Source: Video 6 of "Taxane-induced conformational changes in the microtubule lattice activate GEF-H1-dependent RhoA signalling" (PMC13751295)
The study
The authors treat cultured cells with drugs that act on microtubules, including taxanes such as paclitaxel, and ask whether and how these drugs affect RhoA signalling and the actin cytoskeleton in interphase cells.

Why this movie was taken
It is the solvent control for a matching movie in which paclitaxel is added. An HT1080 human fibrosarcoma cell transiently transfected with F-tractin-mStayGold, a live marker of F-actin, is filmed by spinning disc microscopy. There is one panel, in inverted greyscale, so darker means more F-actin marker. The cell is imaged for 10 min untreated, then DMSO (the drug solvent, no drug) is added and imaging continues for 1 h. A blue border and the label '+DMSO' mark the frames after addition. One image per minute; the printed clock is hh:mm and runs from 00:00 to 01:10. Scale bar 20 µm. The paper does not say clearly whether this cell was serum-starved.

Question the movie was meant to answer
What do the cell's shape, edges and F-actin look like over time before and after DMSO is added, and does anything differ between the two periods?

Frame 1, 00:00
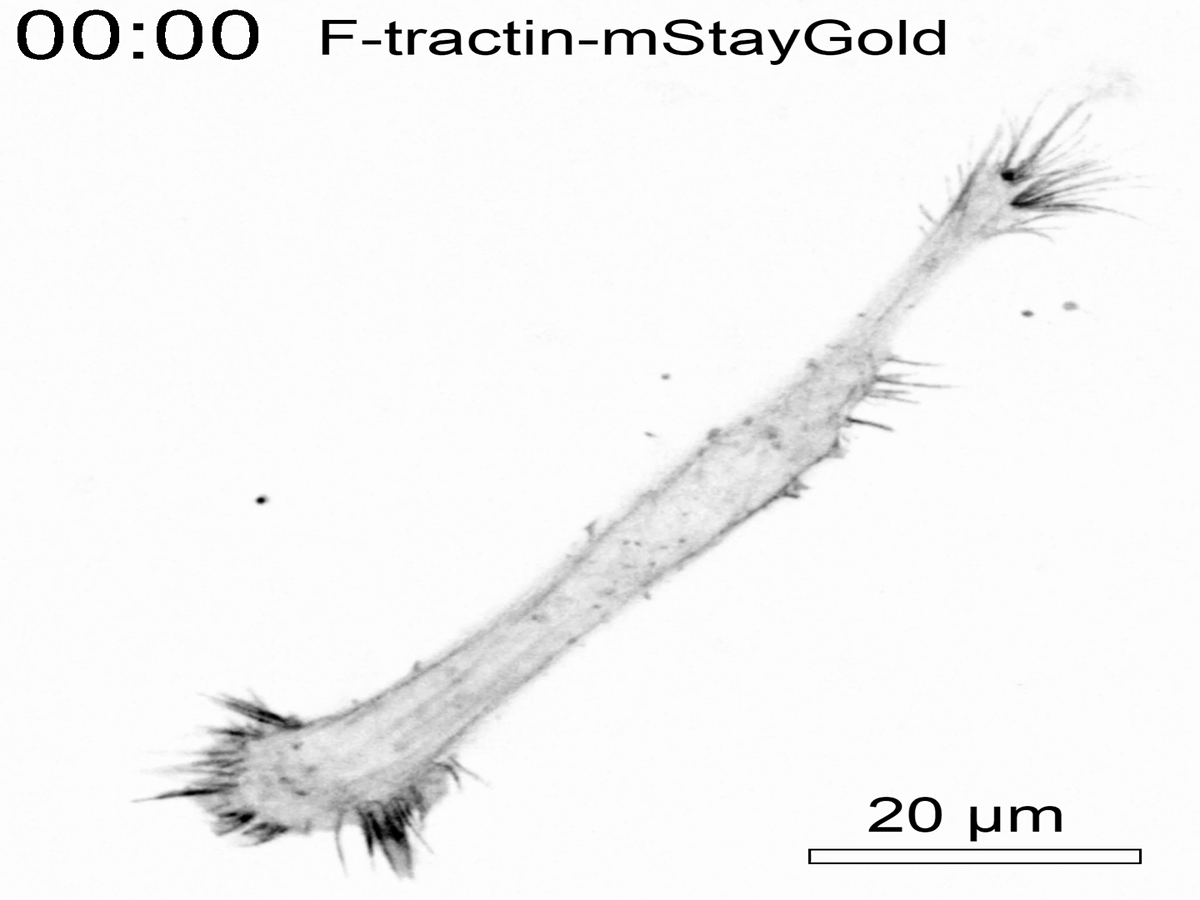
This HT1080 fibrosarcoma cell keeps its shape through a balance: actin polymerisation pushes out its ends, adhesions hold them, and actomyosin tension pulls the cortex inward. In other work, RhoA sets much of that tension, acting through ROCK and myosin II and through formins that build actin filaments. Microtubules feed into this because they support elongated shapes and can hold the RhoA activator GEF-H1 inactive; depolymerising them releases it and triggers contraction (PMC7399486). Whether taxanes, which stabilise microtubules, also alter RhoA signalling is the study's question. This cell will receive only DMSO, so it shows how much an undrugged cell changes on its own.

Before addition, the cell is stretched into a spindle roughly 80 µm long with its spikes (lengths here allow for a picture widened about 1.4-fold relative to its height), with F-actin concentrated at its two ends. The broader end carries short, thick, dense spikes; the narrow end fans out long, thin bundles, several converging on two F-actin-rich foci. A few filopodia-like protrusions also leave one flank. Along the body, F-tractin marks a thin cortex, faint lengthwise fibres and small puncta, without heavy stress fibres or blebs, suggesting modest contractility. A marker-poor oval in mid-body is probably the nucleus. The spikes could be growing filopodia or retraction fibres left by a withdrawing edge; one frame cannot separate these, or say which end leads.

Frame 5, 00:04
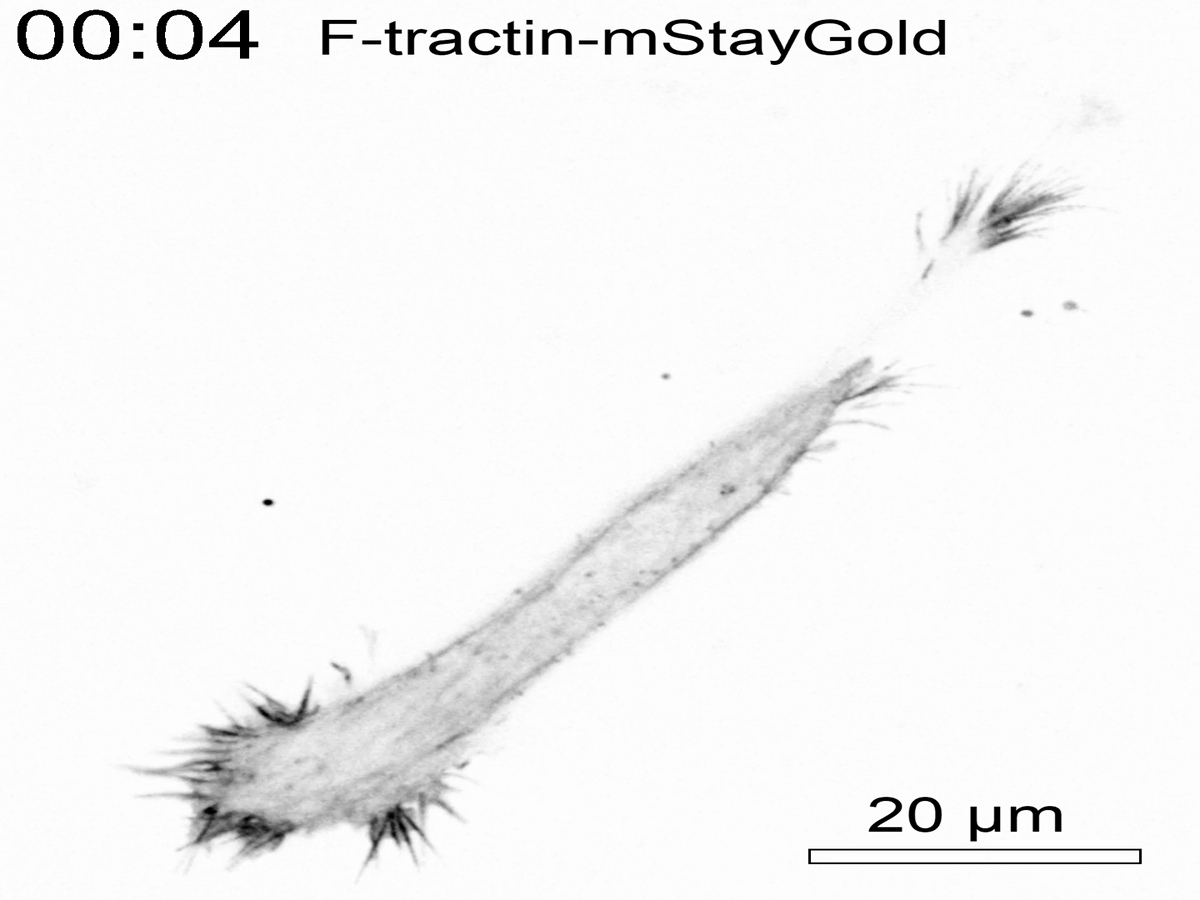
The cell is withdrawing its narrow end, probably as a trailing tail, before any DMSO is added. F-actin marker drains from the neck within about two minutes and stays low, leaving a faint strand between the body and the distal fan. The neck has probably thinned as cytoplasm and cortex were drawn into the body, though part of it could have left the focal plane. The fan moves roughly 3–4 µm inward and its two foci break into separate streaks, suggesting that its adhesions are yielding to tension while still holding. The body's shoulder tapers to a point, without blebbing or new heavy stress fibres, so no strong global contraction is evident. The marker-poor oval, probably the nucleus, moves about 5 µm toward the broad end over these four minutes, so the cell's contents shift along with its tail.

At the broad end, spikes rearrange every minute and thin, ruffle-like sheets appear and fold along one flank, so this end is actively polymerising actin rather than just trailing static retraction fibres. Its margin advances only about 1–2 µm, but together with the moving oval this favours it as the front. Sizeable tail retraction therefore belongs to this cell's undrugged baseline.

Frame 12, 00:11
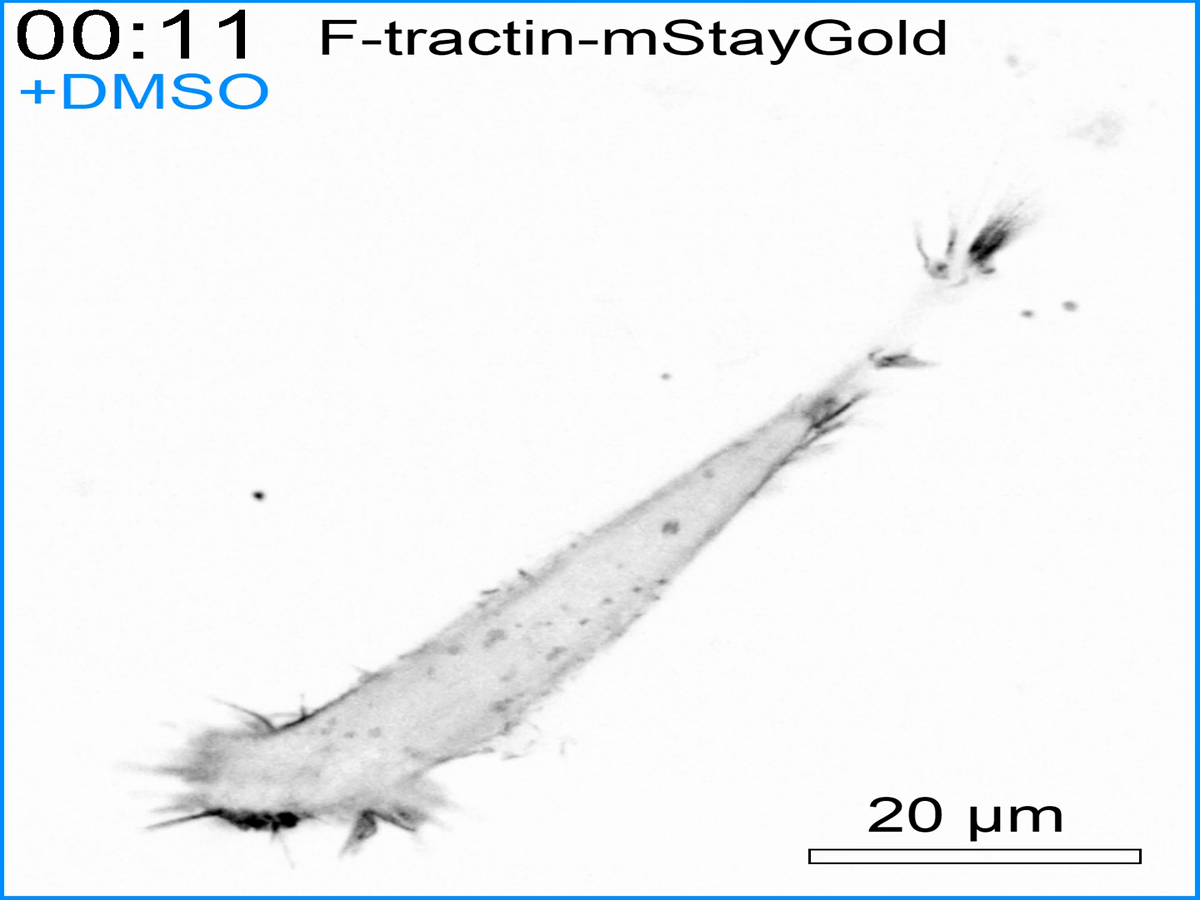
The cell keeps drawing in its tail by slow, adhesion-limited retraction, and most of this precedes DMSO. The body's tapered shoulder moves about 4 µm inward over seven minutes, while the distal fan shifts only 1–2 µm and its streaks gather into one dense bundle beside a few curved ones. Tension is probably pulling against adhesions that still grip. Fine spikes extend from the shoulder from about 00:08, and a small F-actin patch now sits on the neck near where the shoulder had been; a faint strand still spans the gap, supporting a thinned tether rather than a severed tail. The marker-poor oval, probably the nucleus, moves another 6 µm or so toward the broad end by 00:10, about 12 µm since the start.

The broad end keeps remodelling without clearly advancing, so its role as the front rests mainly on that movement. Its spikes turn over, and the dense F-actin along one flank was already forming by 00:08. In the first DMSO frame, its spikes blur, lengthwise fibres fade, puncta look larger and the body's signal drops by about a fifth, all within one minute. Specks on the glass blur slightly in the same step, so focus has probably moved up from the cell's underside, and this is not evidence of actin loss. No blebbing or abrupt contraction accompanies the solvent.

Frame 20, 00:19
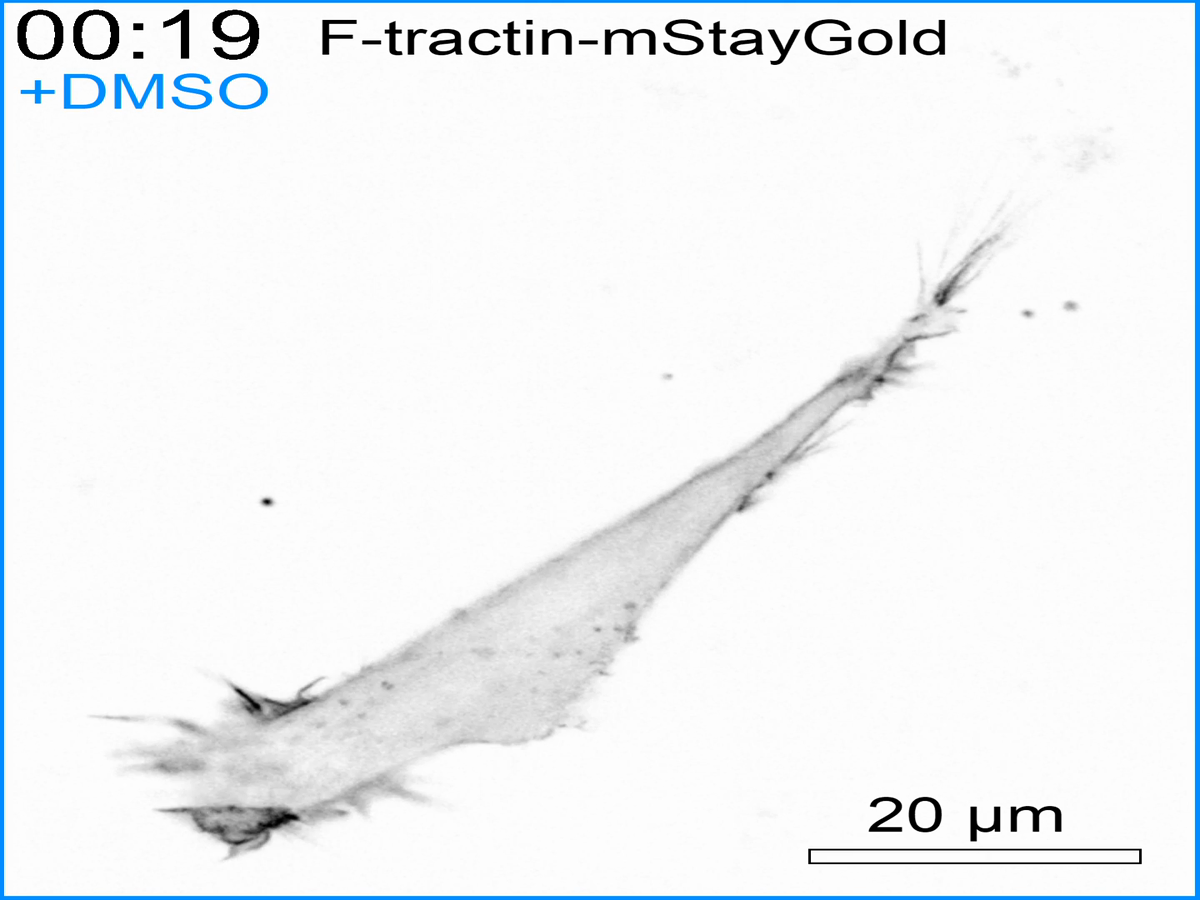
The cell partly reverses its tail withdrawal: cytoplasm and cortex move back along the neck, while the distal anchor slips toward the body. The retreating shoulder advances about 6 µm outward, with a brief setback at 00:15, and now almost meets the fan, supporting an intact tether. The fan's base shifts about 4 µm inward, part of it in the last minute, and its dense bundle thins into narrow streaks, probably as adhesions give way. Some refilling could be a focal shift, but the marker advances over several minutes and short spikes form along the narrowed tail. The tail therefore fluctuates rather than steadily retracting, as I had implied. The marker-poor oval, probably the nucleus, has stopped moving toward the broad end.

Along the body, one flank bulges into a broad, thin-edged lobe as the tail tapers, suggesting redistributed cytoplasm or local spreading. At the broad end, actin spikes give way to folding sheets and back again within minutes, typical of ruffling, without clear net advance. The lengthwise fibres seen before addition have not returned and specks on the glass remain slightly blurred, so the imaging plane has probably stayed above the cell's underside, where stress fibres would be hardest to miss. Eight minutes into DMSO, no blebs, global contraction or, in this plane, heavy stress fibres appear.

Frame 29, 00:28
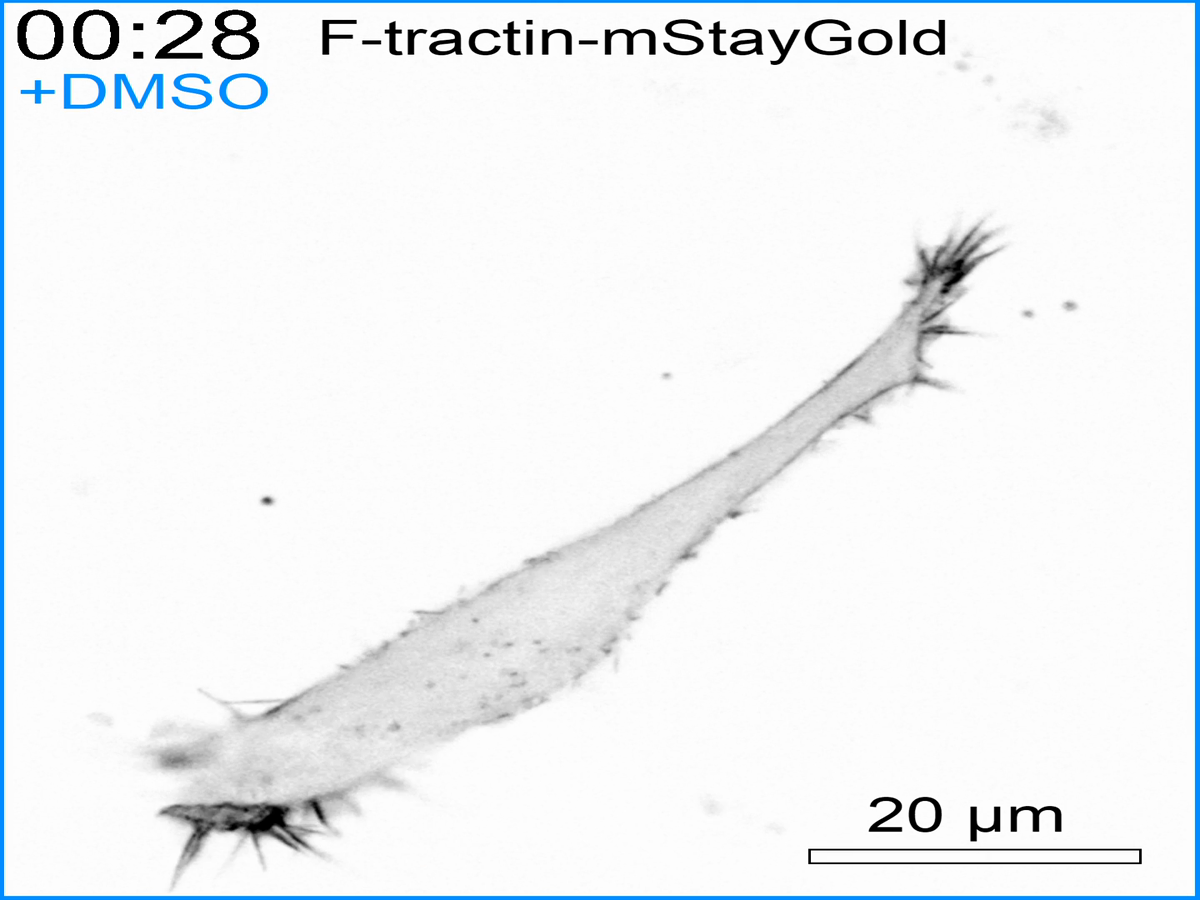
The cell has rebuilt its narrow end into an actively protruding tip, so my label of trailing tail no longer fits well, and front and rear are unsettled. Cytoplasm and cortex advance another 4 µm or so to join the distal anchor, which stops slipping inward, and the neck widens. From 00:22 to 00:26, small triangular sheets and spikes form and turn over beside it, while the long streaks give way to a dense crown of short spikes. This probably reflects renewed local actin assembly, perhaps with new adhesions, though neither Rac/Cdc42 activity nor adhesions are labelled.

At the broad end, F-actin concentrates along one flank, where folded ruffles give way to radiating spikes, while spikes opposite dwindle. The outermost protrusion extends until about 00:24, then withdraws or lifts from focus. The side lobe flattens only after 00:26, suggesting local retraction. Puncta persist along the body, varying in size from minute to minute. Seventeen minutes into DMSO, the cell is still an unblebbed spindle without heavy stress fibres in the plane imaged.

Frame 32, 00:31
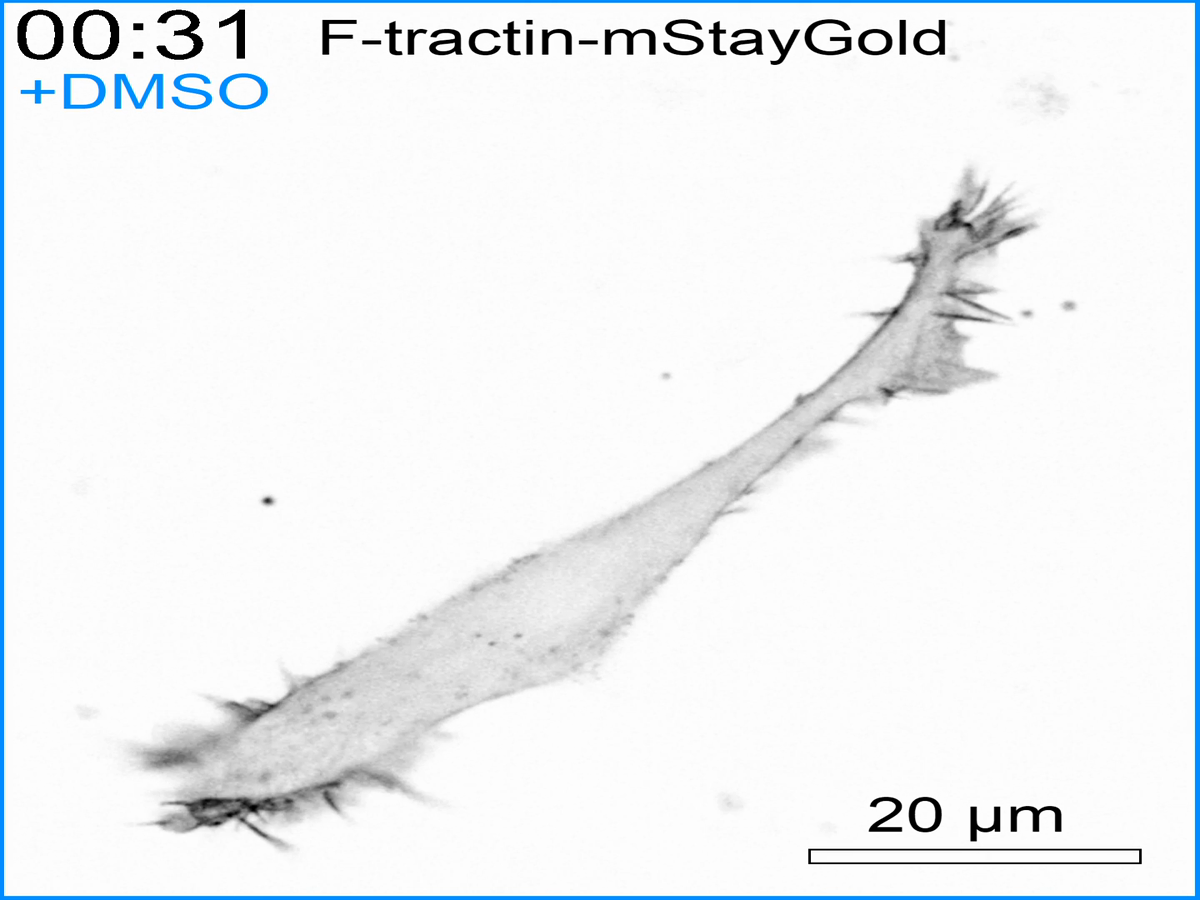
The cell is now pushing its narrow end outward by lamellipodia-like spreading, strengthening the view that this end has become an active protrusion. Thin F-actin sheets web the crown's spikes by 00:29 and broaden by 00:30. The crown's dense base then lies 4–5 µm farther out, and cytoplasm fills the shaft behind it by 00:31. A separate triangular sheet, about 7 µm along its base and reaching about 4 µm out, spreads from one flank behind the crown, within about a minute. Branched actin assembly, probably Arp2/3-driven, would explain these sheets between bundled spikes, but neither Arp2/3 nor Rac is labelled.

The neck thins as the tip extends, and the side lobe's edge keeps drawing in near the broad end, so the cell probably redistributes cytoplasm and tension. At the broad end, radiating spikes collapse into a folded ruffle by 00:29, and new spikes later appear on both flanks, without net advance. Twenty minutes into DMSO, protrusion remains vigorous, without blebbing or global contraction.

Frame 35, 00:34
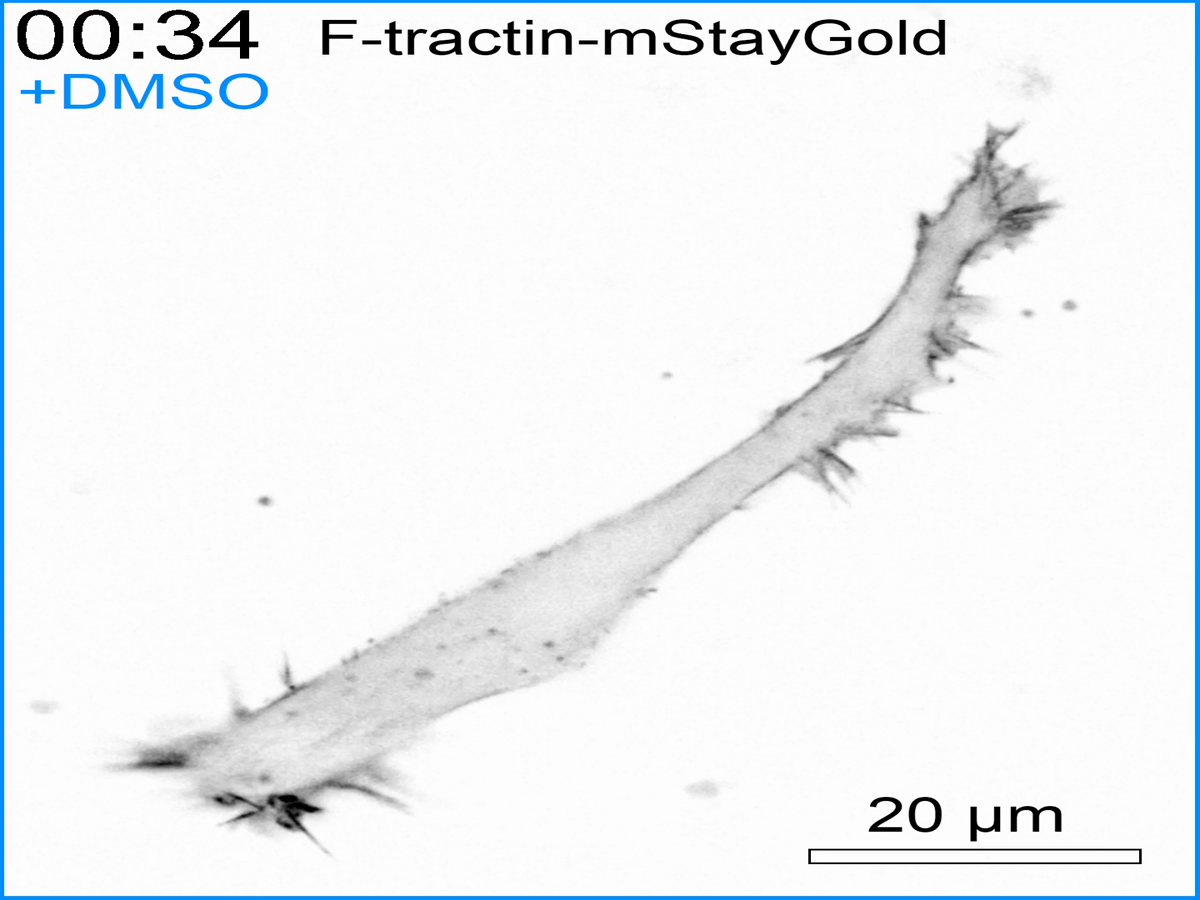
The cell turns short-lived protrusions at its narrow end into a longer, thicker cytoplasm-filled arm, further evidence that this end is advancing. The crown's base moves another 4–5 µm outward, well over 1 µm per minute, and sheets repeatedly fill in between its spikes. The triangular side sheet collapses by 00:32 into a dense, spiky F-actin edge, probably as its network folds or retracts. Cytoplasm then widens the shaft there, and by 00:34 the neck too has broadened, so its earlier thinning was transient. Pressure-driven flow from the body could fill the arm, but adhesions that would hold the gain are unlabelled.

Small sheets and spikes spread down that flank toward the body, while those opposite come and go, one sheet vanishing between 00:33 and 00:34. At the broad end, a compact ruffle opens into radiating spikes and shifts slightly toward the body as a neighbouring spike cluster persists, so this end shows turnover rather than clear retraction. Protrusive remodelling continues 23 minutes into DMSO, without blebbing or, in the plane imaged, heavy stress fibres.

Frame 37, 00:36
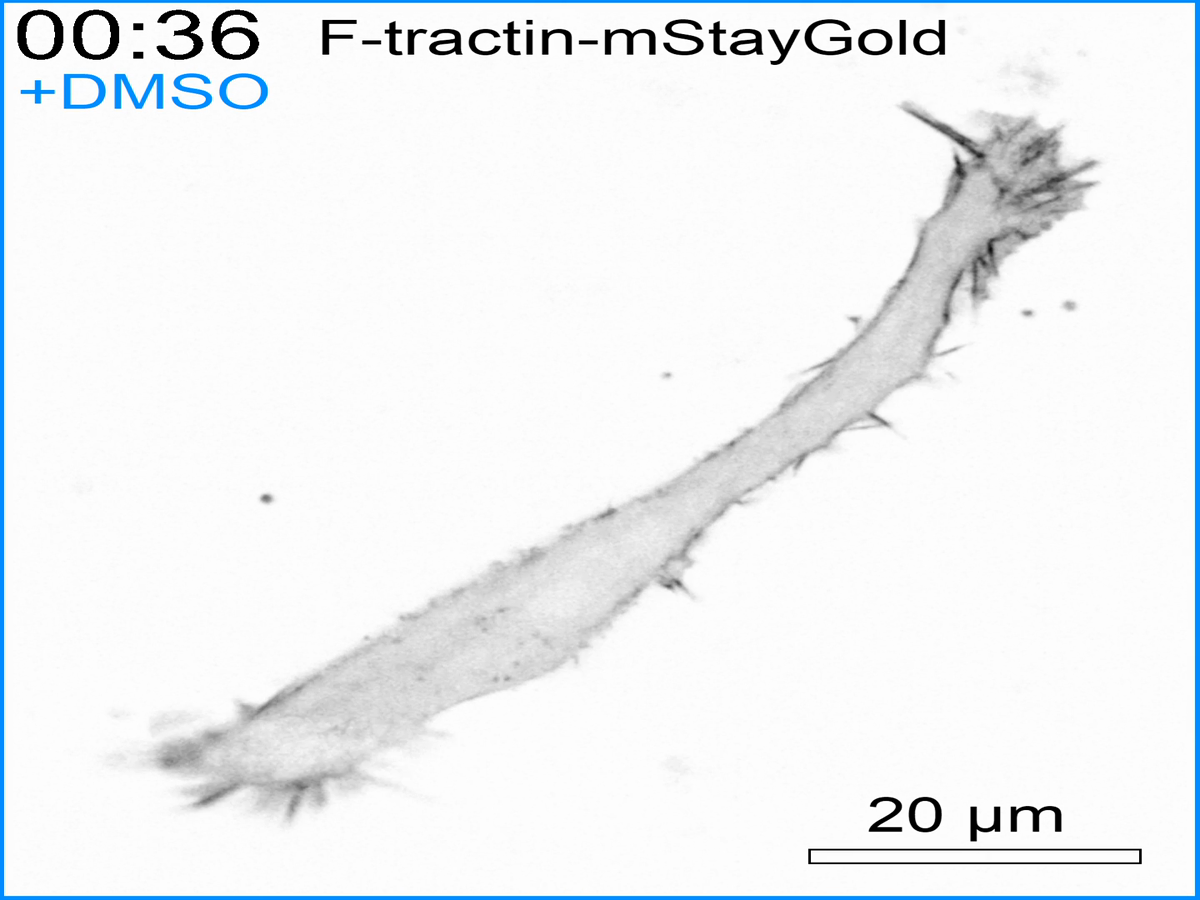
The cell now concentrates its protrusion at the narrow end, where a lamellipodium-like fan grows from the crown. Most of the outgrowth comes in the first minute: by 00:35 a thin F-actin sheet reaches roughly 4–5 µm beyond the crown's earlier sheet. By 00:36 its outer limit hardly advances, but sheets merge along one side into a broader fan and dense streaks cross its interior. These could be bundles within the network or folded ruffles. A thick spike about 7 µm long now projects from one corner, either newly elongated or swung from a shorter neighbour. Meanwhile, many spikes and small sheets along the arm's flank shrink, leaving a smoother shaft. The tip may be drawing actin or its regulators from the flanks, though independent turnover would look similar.

At the broad end, the dense ruffle disperses into short, weaker spikes; the outermost projection shortens and blurs, so it may be withdrawing or lifting. Protrusion increasingly favours the narrow end, without blebbing or global contraction 25 minutes into DMSO.

